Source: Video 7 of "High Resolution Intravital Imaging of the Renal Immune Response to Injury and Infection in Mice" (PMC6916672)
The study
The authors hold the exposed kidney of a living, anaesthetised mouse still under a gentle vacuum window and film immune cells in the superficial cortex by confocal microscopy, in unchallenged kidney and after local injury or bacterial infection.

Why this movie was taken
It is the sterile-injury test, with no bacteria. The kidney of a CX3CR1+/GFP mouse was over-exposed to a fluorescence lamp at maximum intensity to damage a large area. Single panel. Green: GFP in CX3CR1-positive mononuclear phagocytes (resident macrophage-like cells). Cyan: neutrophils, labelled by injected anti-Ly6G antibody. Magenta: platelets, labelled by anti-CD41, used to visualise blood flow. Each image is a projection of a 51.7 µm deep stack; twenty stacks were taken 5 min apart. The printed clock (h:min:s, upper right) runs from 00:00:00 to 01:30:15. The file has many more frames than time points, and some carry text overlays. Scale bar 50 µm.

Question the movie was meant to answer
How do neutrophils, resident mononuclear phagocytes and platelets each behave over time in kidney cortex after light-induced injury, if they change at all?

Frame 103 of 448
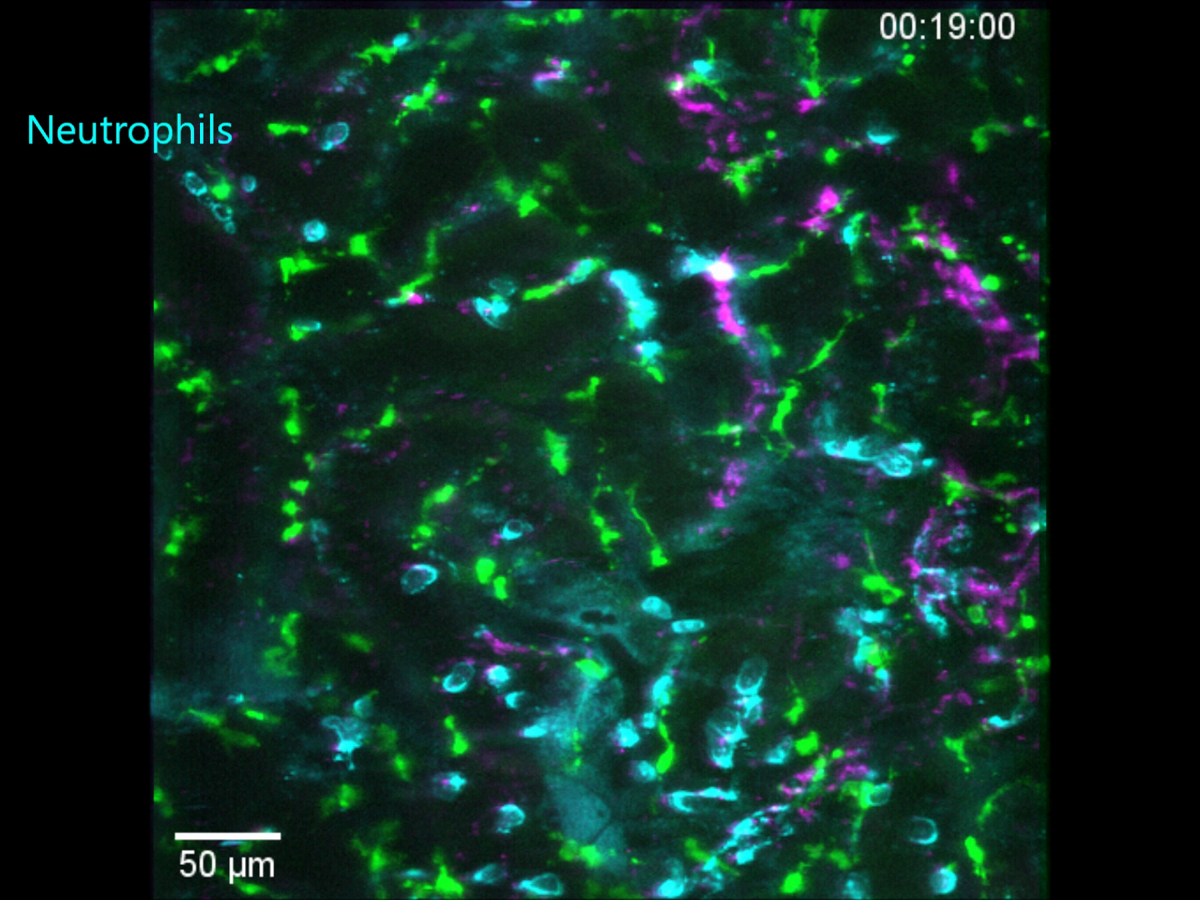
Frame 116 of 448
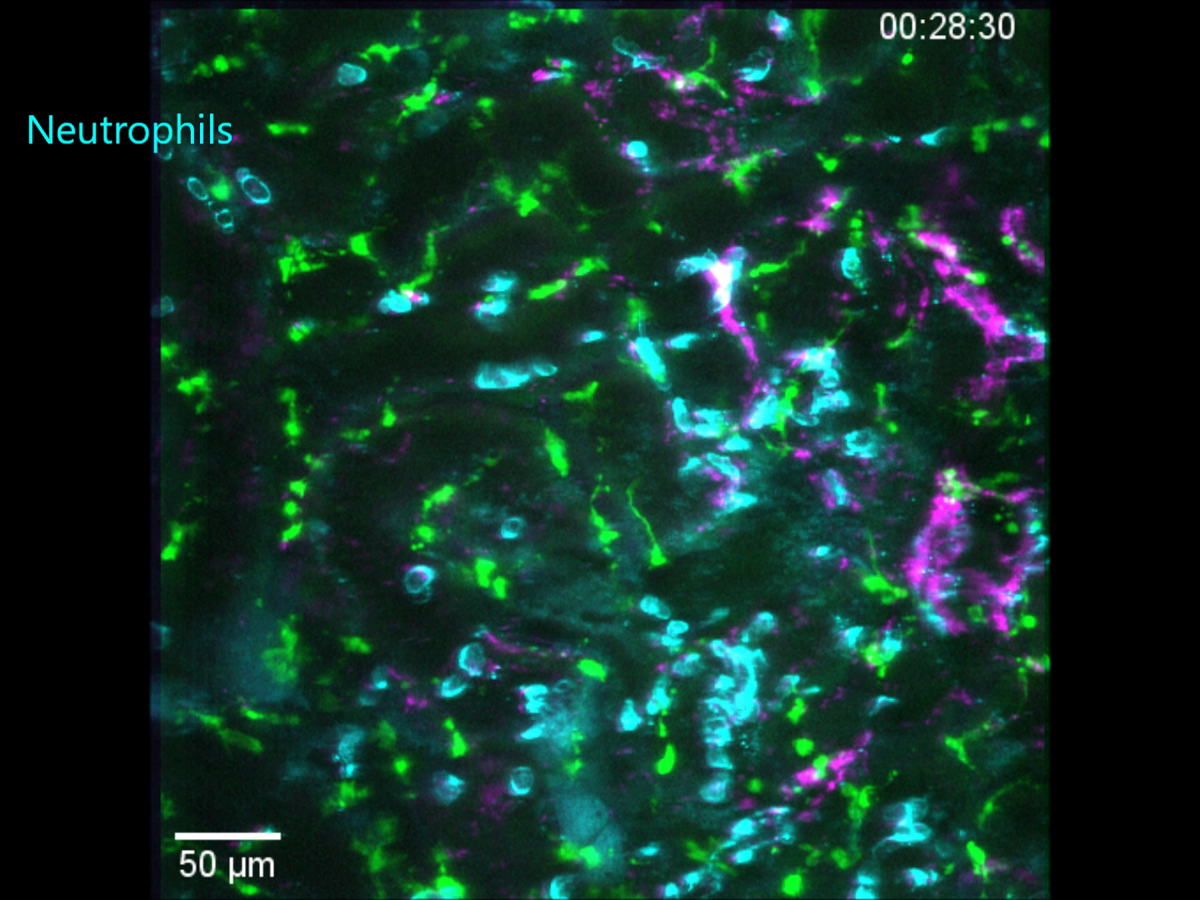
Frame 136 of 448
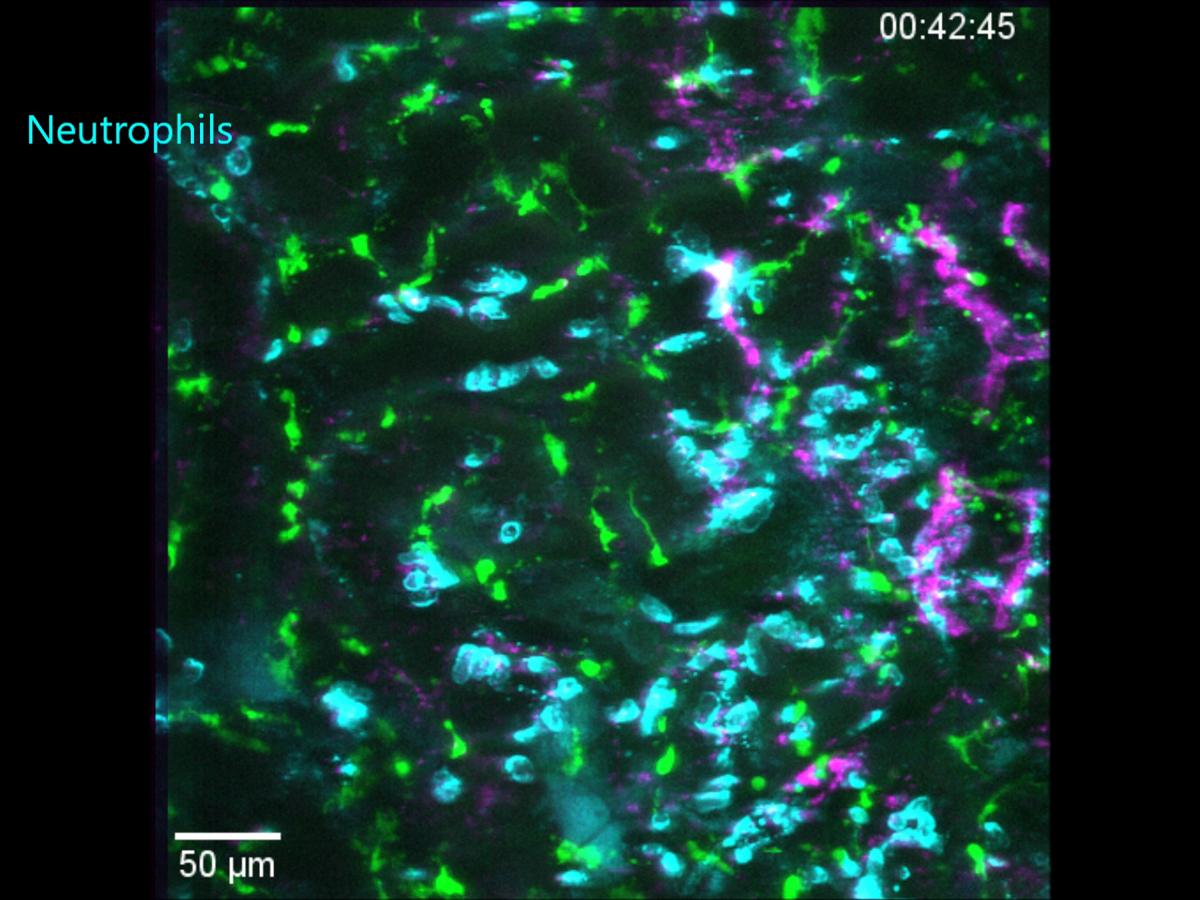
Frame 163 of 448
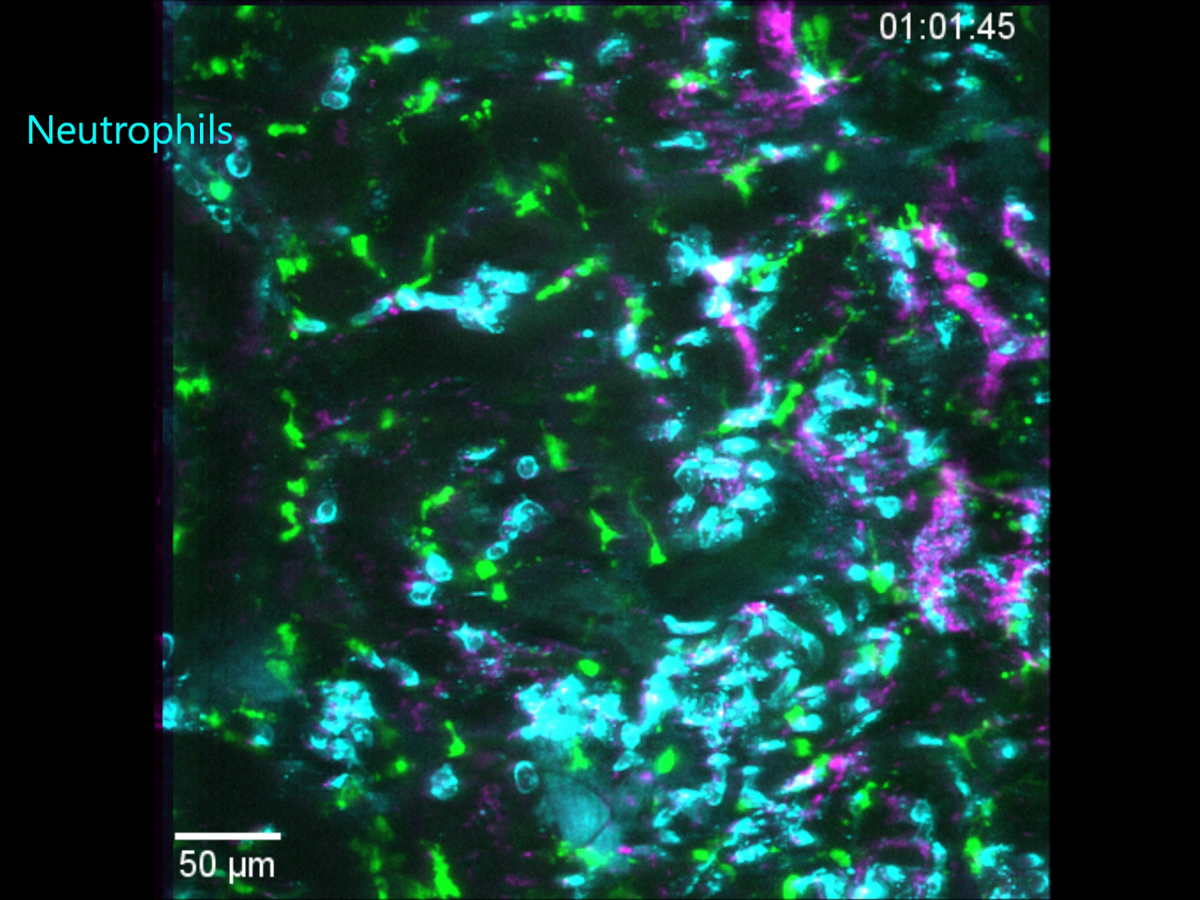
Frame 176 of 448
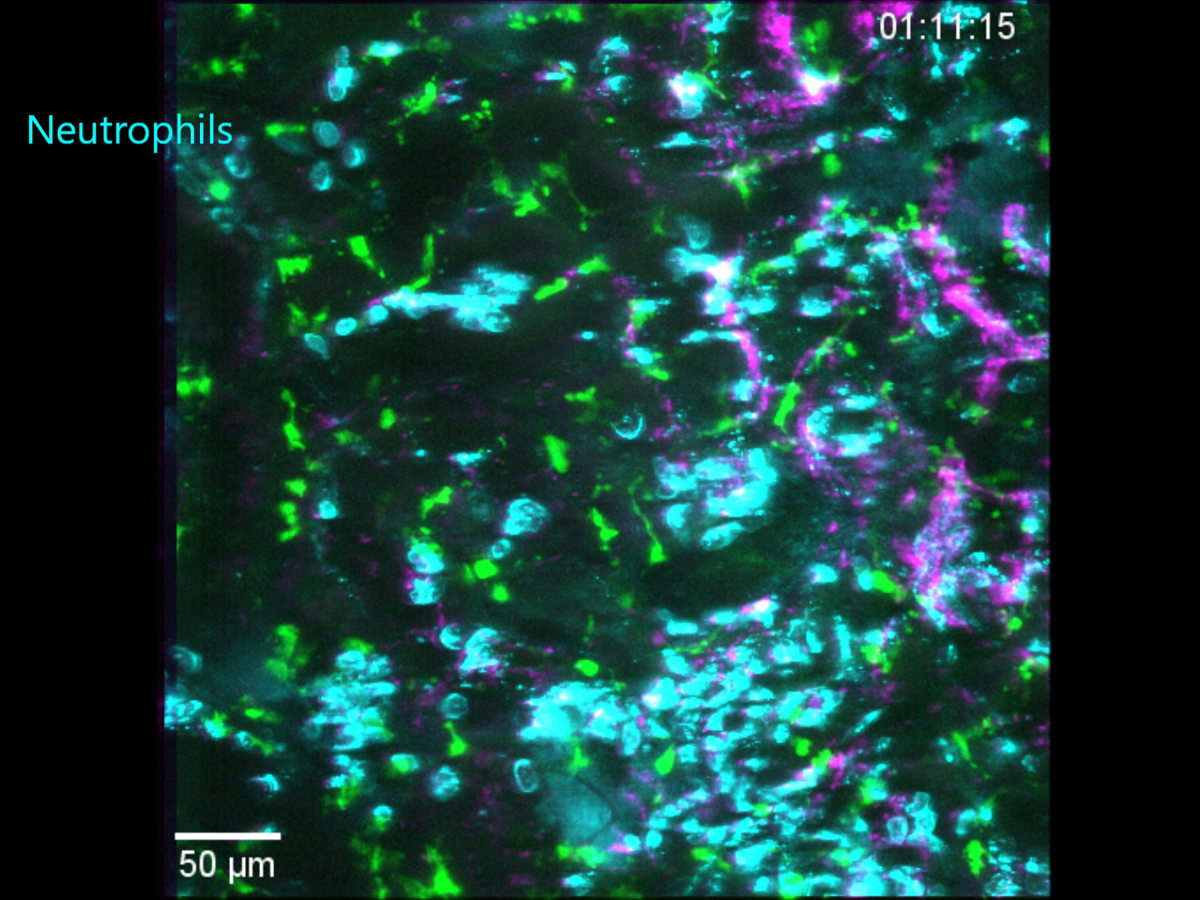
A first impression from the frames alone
Platelets fill the large vessel deposits before neutrophils do, but rise together with neutrophils in the swarms. Frames: CD41 fills the diagonal vessel by about 9 min and the tangle by about 14-28 min, while most Ly6G signal there comes later. My earlier measurement put half-rise in the tangle at about 20 min for CD41 and 35 min for Ly6G. In the swarms the two markers rise nearly together. Knowledge: adherent platelets can capture neutrophils in inflamed muscle venules [PMC4859536]. Inference: sterile light injury may recruit neutrophils in two ways, a platelet-first thrombotic route in some vessels and a platelet-poor, cue-driven route in the swarms. Blocked flow could give the same order, and the authors used CD41 only to show blood flow.

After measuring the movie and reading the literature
Platelets fill some injured kidney vessels before neutrophils
After light injury to one mouse kidney, platelets clearly filled two of four vessels measured about 12 to 15 minutes or more before neutrophils gathered there, but whether the platelets drew the neutrophils in cannot be told from this film.

What cannot be tested comes first: this is one field in one mouse, with no platelet depletion, no flow dye and no second movie carrying a platelet label. Cause is open.

When kidney tissue is burned by light, platelets seal vessels and neutrophils arrive to clean up. The first reader saw platelets filling some vessels before neutrophils, but both rising together in the swarms, and proposed two recruitment routes.

The same recording is published without the neutrophil colour, so platelets can be measured without being hidden. In 2 of 4 vessel regions the order is clear. In the right diagonal and the tangle CD41 half-fills at about 20 min and Ly6G at 48 and 35 min; cutting the record at 57 min leaves lags of 15 and 12 min, clear of zero. The central vessel leads in one time window of two. The upper-edge vessel, one of those named, is unresolved and its bootstrap points the other way. Segmented deposits give CD41 first in 6 of 6 and in 5 of 6 with an earlier mask, but they were picked on CD41. The central swarm lags about 4 min; the lower swarm 2 or 13 min depending on the cut. Colour spillover is too small to explain swarm platelets.

The two-route reading is weak. A platelet-chosen mask gives 17 and 36 min, a neutrophil-chosen mask 26 and 27, so how regions are picked shapes the contrast. Across 166 tiles lag does not follow final platelet signal.

Do plugs gather neutrophils? The tests disagree. Early platelets hardly predict later neutrophils over 228 tiles (rho 0.06), and the 10 µm zone of plugs defined at 28-43 min is ordinary (73rd percentile). But cores of that mask are at the 95th percentile, and plugs defined at 14-24 min, with their 10 µm zone, are at the 98th; the position-detrended tile correlation is at the 97th. Tissue 20 to 45 µm away half-fills earlier yet gains less later. Several masks and windows were tried, so these are leads. They fit plugs attracting neutrophils, and equally plugs and neutrophils both marking the worst injury.

The paper mentions platelet accumulation and shows it in Figure 6, without comparing timing in the passages read. Platelets before neutrophils is known in inflamed muscle, and a review cites it for laser clots. What is left as new is the lag in kidney vessels, a modest addition.

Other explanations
1. Platelet plugs locally capture or attract neutrophils (the first half of the reader's idea). For: order; early-plug enrichment at the 93rd to 99th percentile for core and 10 µm zone. Against: enrichment depends on the mask (73rd percentile with the later one), raw tile prediction absent, shared injury gives the same map. About 30%.

2. Two separate routes, platelet-first in vessels and platelet-poor in swarms. For: short lag in the central swarm. Against: the contrast is partly a selection effect (CD41-chosen mask 17 / 36 min, Ly6G-chosen mask 26 / 27); lag does not follow final CD41 over 166 tiles (rho 0.03); the upper edge does not fit; the swarms also gain CD41. About 10%.

3. Blocked flow delays neutrophils in the plugged vessels. For: nearby tissue half-fills sooner. Against: no flow tracer, and 45-70 µm away is as late (43 min). Compatible with the main account; not separable.

4. Optical artefact. Ly6G is BV421 and CD41 BV605, both 405 nm excited. Ly6G-into-CD41 spillover is at most about 10% and removing it keeps the swarm rise. The reverse leak could add a little Ly6G in cores but not in the 10 µm shell. GFP pattern correlation on the right falls to 0.64 with about 3 px drift, so focus change is possible. About 5% as main cause.

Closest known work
Nearest opened: PMC4859536 (by keyword), inflamed cremaster venules, where platelets adhere first, 'immediately before neutrophils', and CD40/P-selectin blockade reduces contact. Same: order. Differs: muscle, cytokine stimulus, adherent platelets rather than dense plugs, causal tests.

PMC7653352 (review, opened by keyword) cites laser-injured cremaster arterioles where neutrophils roll and adhere only after thrombi form (Kim 2013), and another study where neutrophils come first. Same: light injury, clot then neutrophils. Kim 2013 was not available.

PMC13530138 (opened by keyword): sequential venular thrombo-inflammation in mesenteric ischaemia; other organ and insult.

PMC10203137 (opened by keyword; abstract): platelet chemokines guide neutrophils to injured muscle.

PMC12128961 (abstract only): kidney perfusion defects after cisplatin. Slaba 2015 (liver) seen only as a reference.

Left as new: the lag measured in kidney cortex vessels after light injury, in one field.

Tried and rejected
Ly6G masking of CD41: rejected, Video 8 is unmasked and agrees. Spillover as the source of swarm CD41: rejected as main cause. Late-biased half-times: the 57 min cut shrinks the diagonal lag from 33 to 15 min but keeps it. 'Neutrophils show no preference for plugs': withdrawn after the core and early-plug tests. Early Ly6G predicting later CD41: absent (rho 0.02). Positive control for the tile test: late CD41 gain against late Ly6G gain gives rho 0.37, above all shifted maps. My first upper-edge box missed the vessel and was redrawn. A check used 0.42 µm/px and so understates distances by about 12%; checks use 0.476.

